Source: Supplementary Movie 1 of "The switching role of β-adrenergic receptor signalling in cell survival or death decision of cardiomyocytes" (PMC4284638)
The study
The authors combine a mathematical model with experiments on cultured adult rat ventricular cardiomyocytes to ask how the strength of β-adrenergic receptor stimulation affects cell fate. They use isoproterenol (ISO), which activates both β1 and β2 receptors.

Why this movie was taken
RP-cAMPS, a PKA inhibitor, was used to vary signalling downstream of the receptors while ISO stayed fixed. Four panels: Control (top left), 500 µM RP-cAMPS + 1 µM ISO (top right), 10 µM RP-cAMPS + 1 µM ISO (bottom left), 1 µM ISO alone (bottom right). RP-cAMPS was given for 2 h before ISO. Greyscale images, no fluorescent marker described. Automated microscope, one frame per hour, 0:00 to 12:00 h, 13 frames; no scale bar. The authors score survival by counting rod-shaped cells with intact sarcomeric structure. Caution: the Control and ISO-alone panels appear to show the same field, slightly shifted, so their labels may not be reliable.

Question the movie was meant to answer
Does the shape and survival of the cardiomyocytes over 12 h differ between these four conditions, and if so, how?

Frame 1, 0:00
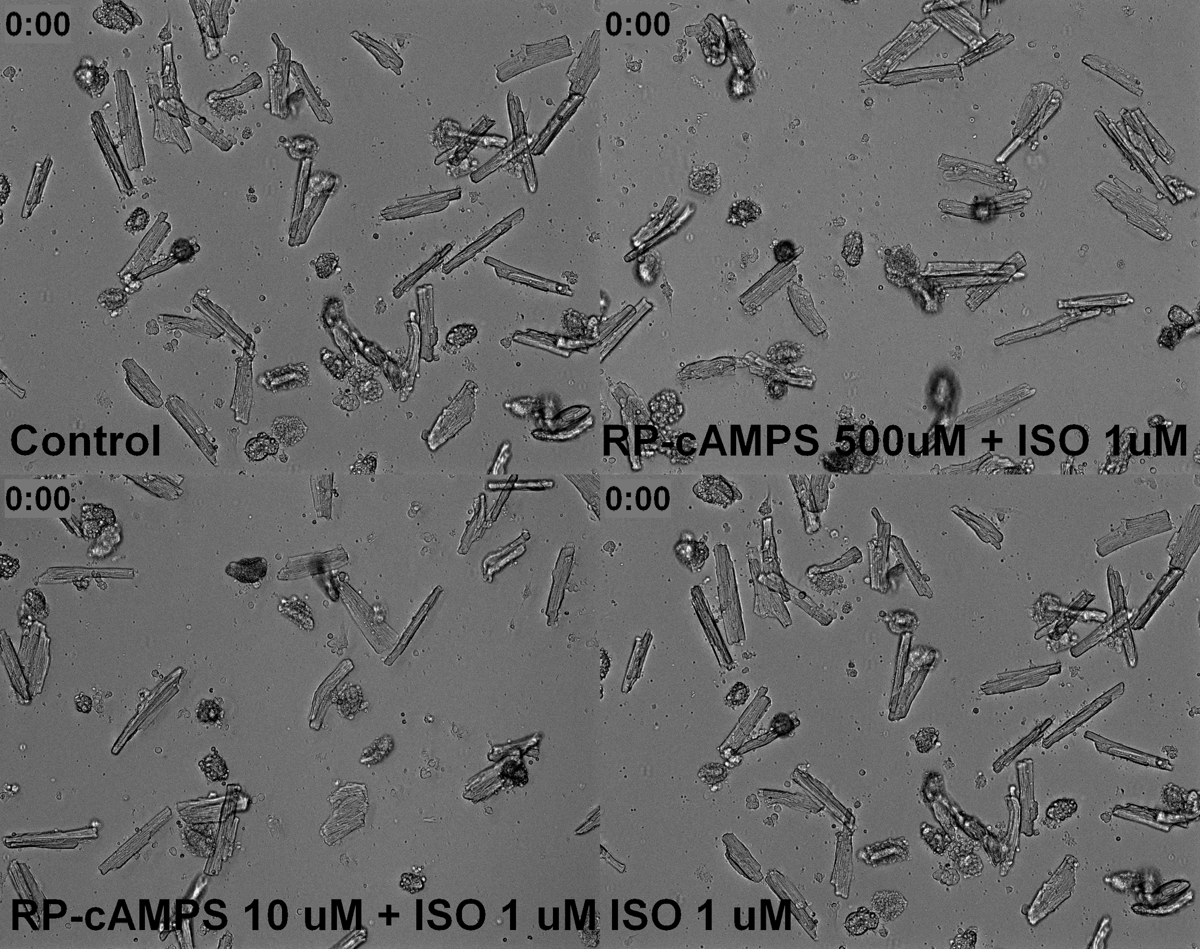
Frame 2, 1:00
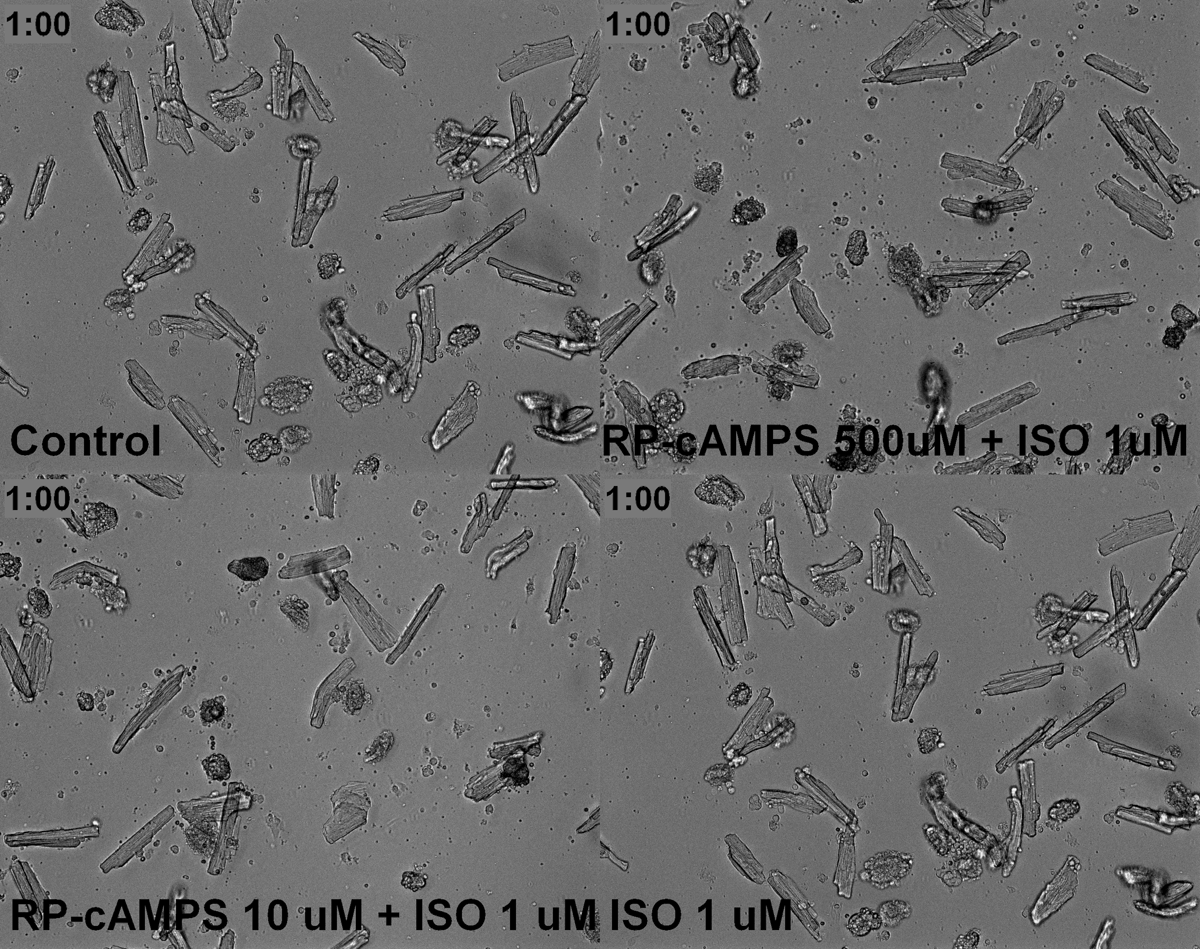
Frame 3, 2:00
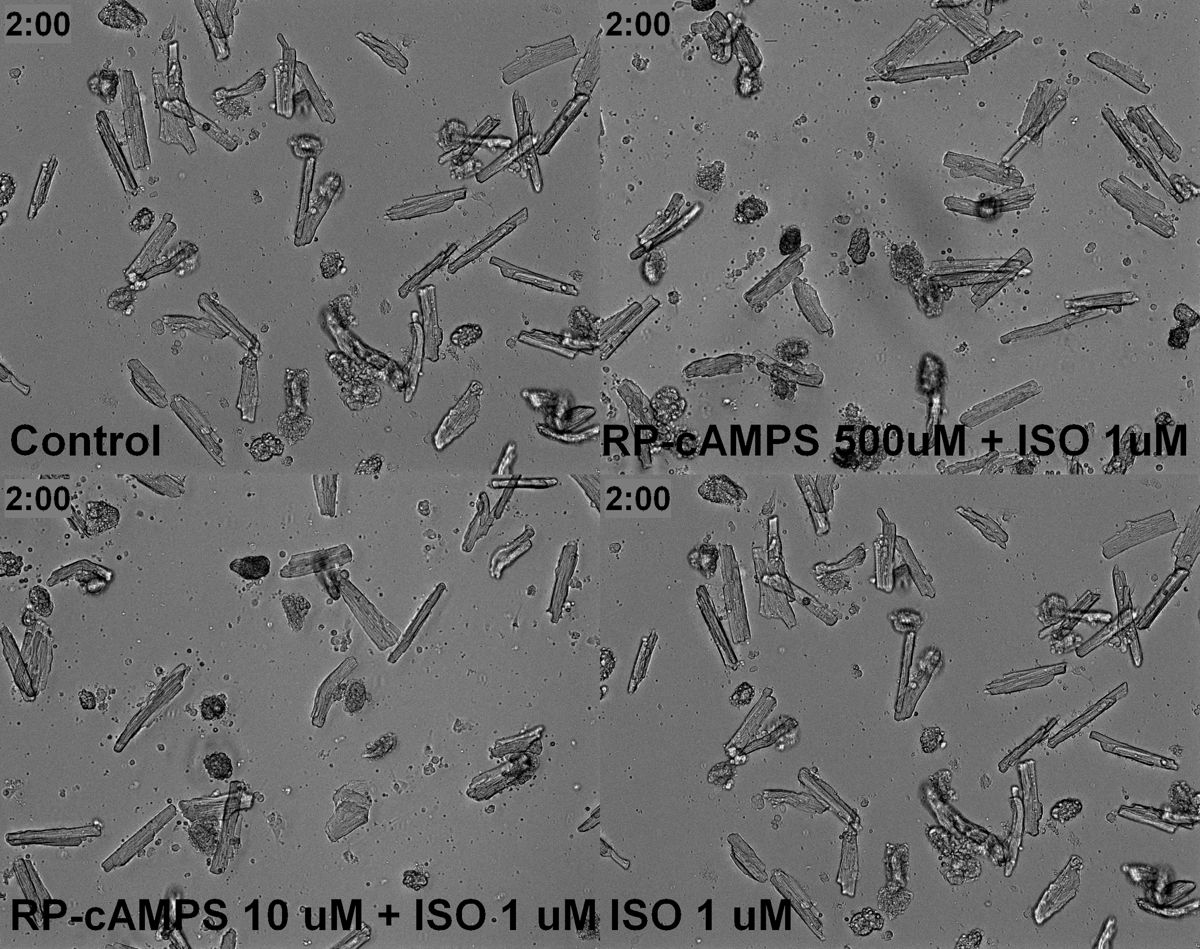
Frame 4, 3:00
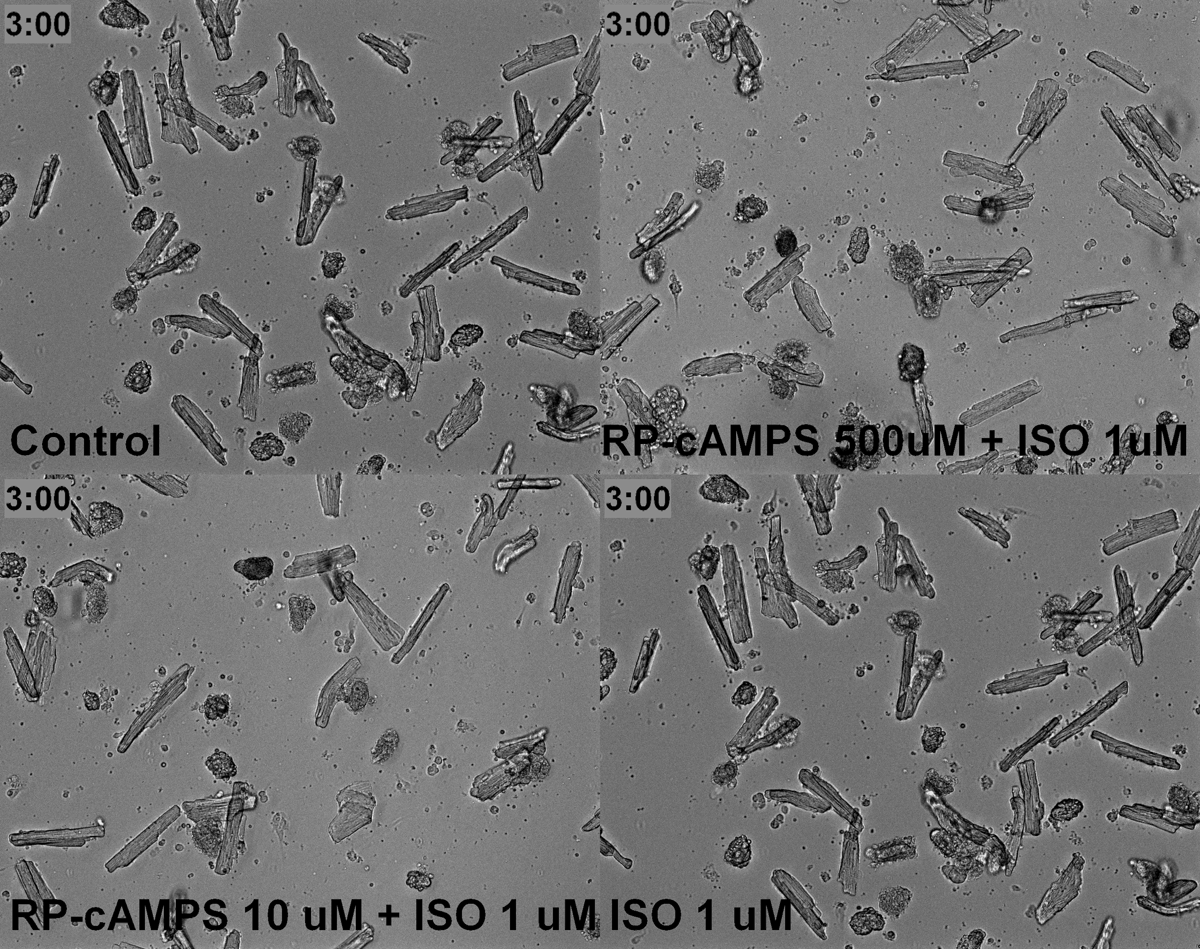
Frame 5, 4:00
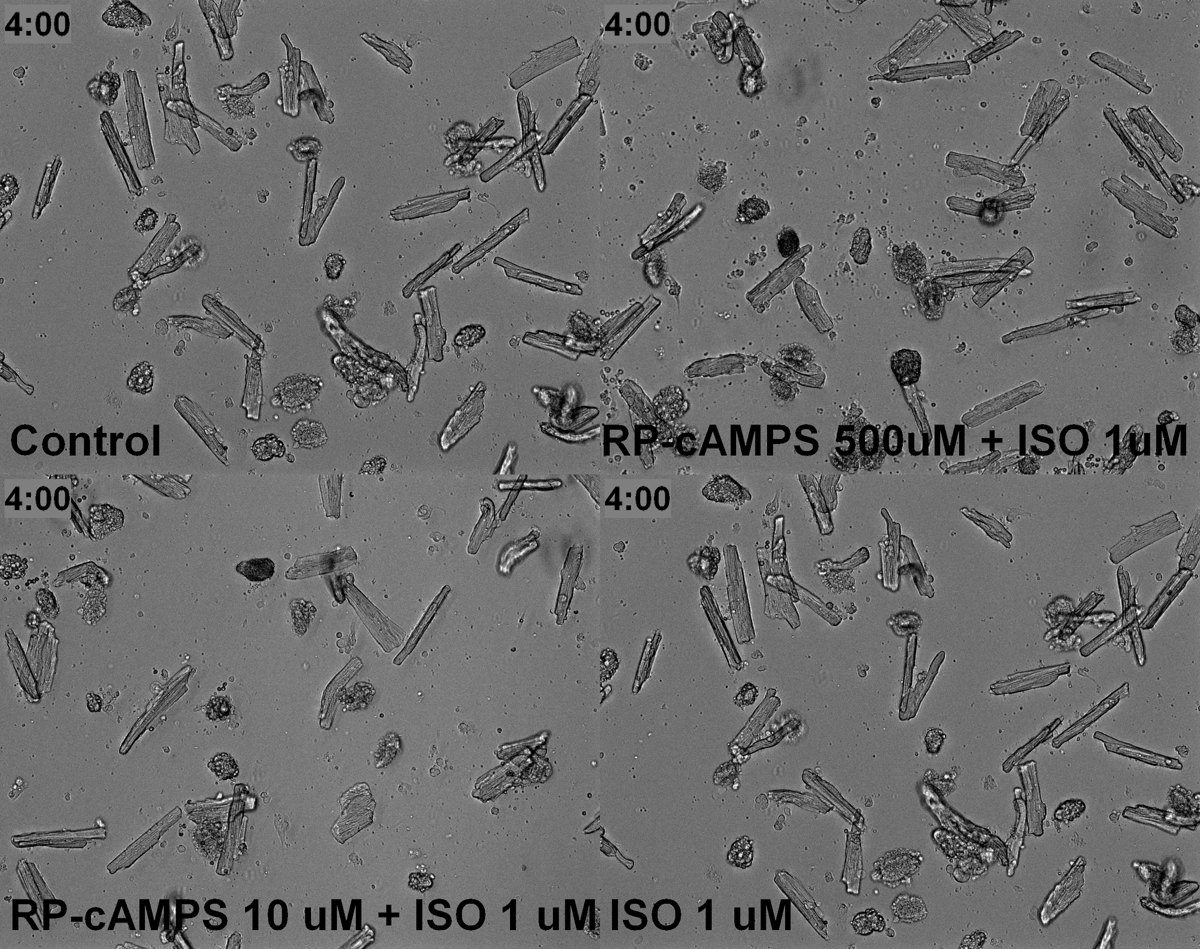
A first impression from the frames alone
Control and ISO alone are the same recording with small offsets. Seen: the same rods, clumps, tumbling cell and collapses occur at the same times in both panels throughout. The comparison of ISO with Control is therefore empty, and the true identity of the field matters. Inference: its low losses could fit an actual Control, but this cannot be proved from the movie.

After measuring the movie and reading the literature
Control and drug panels show one recording
In this published movie the panel labelled untreated heart cells and the panel labelled drug-treated heart cells are one and the same recording in all 13 frames, so the movie cannot show any difference between those two conditions.

The movie asks whether heart muscle cells keep their rod shape under four treatments. Its key contrast, untreated cells against 1 uM isoproterenol alone, is absent: in 13 of 13 frames both panels are one recording.

The strongest evidence lies in empty parts of the image. Camera noise is new in every exposure, yet cell-free patches correlate at about 0.80 between the panels, against 0.02 between one panel and its next hour; the worst patch of any frame still reaches 0.75. One fixed half-row interpolation turns Control into ISO in all 13 frames, leaving about 4 grey levels and no local event, while the same test readily sees the differing text label (63-71). The margins match in the frame tested, and passing blurred objects match too.

The 'small offsets' need correcting. The montage has an odd height, and clocks in both lower panels, one over an unrelated field, are displaced by about a third of a pixel. That indicates scaling, not stage movement, although the clock and picture values differ slightly and I did not resolve why.

Four other 12 h movies contain neither this field nor, at frame 1, another duplicate pair. Ten were not opened.

Which label is true is untested, because raw files are unavailable. Both other 1 uM isoproterenol fields lose more structure by 12 h (18-19% of textured patches recognisable, against 34% here), favouring Control. But the intervals overlap, and this field scores no higher than the two RP-cAMPS fields, contrary to the plotted order of control above 10 uM. I put Control at only 0.6, isoproterenol at 0.3 and some other condition at 0.1.

The consequence is limited. Supplementary Figure 3 reports three preparations, and Figures 6 and 7 plot low survival at 1 uM isoproterenol. The movie neither supports nor refutes these; it fails to illustrate the Control-isoproterenol step. The two RP-cAMPS panels are separate fields, but lack a sure partner for comparison.

The paper does not mention a shared field, and its other relevant figures show no sign of it. One search found no correction. The nearest known category is 'simple duplication', which a survey rates the most likely to be honest error. That the panel was duplicated is seen; that it happened at montage assembly is inferred; nothing bears on intent. This is an artefact worth knowing before reuse of the movie, and not biology.

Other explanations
(a) Two wells that look alike: excluded by shared noise in 13/13 frames, below 0.005.
(b) Two overlapping stage positions: against it, zero horizontal shift, the same margins and shared noise, below 0.005.
(c) A single recording truly of 1 uM ISO placed in the Control slot: about 0.3. For: persistence no higher than in the RP-cAMPS + ISO fields, overlapping intervals. Against: both other 1 uM ISO fields lose more.
(d) A single recording from a third condition in both slots: about 0.1. Against: absent from the four movies opened; not tested in the rest.
(e) A later file fault copying a quadrant: below 0.02, because the two copies carry different, correctly placed labels.

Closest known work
PMC4941872 (opened in passages): survey of inappropriate image duplication. Its category I, 'simple duplication', is two identical panels said to show different conditions, which it rates the most likely category to be honest error. Same kind of problem; here it is a time-lapse montage. What is left as new is only that it occurs in this movie.
PMC4284638 (source, opened): does not mention it.
PMC4979494 (not opened; abstract): beta1/PKA and cardiomyocyte death, background only.

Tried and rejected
- Integer-pixel matching gave NCC 0.90 with a shift flickering between 0 and 1 px, which could look like two acquisitions; sub-pixel alignment gave a constant half row.
- The first cross-movie search printed nothing and was replaced.
- Looked for the field in the other 1 uM ISO panels to settle its label: absent.
- Patch persistence as a survival index: the intervals overlap and it does not follow the plotted order in this movie, so it cannot settle the label. My earlier 0.75 for Control was too high and is now 0.6.

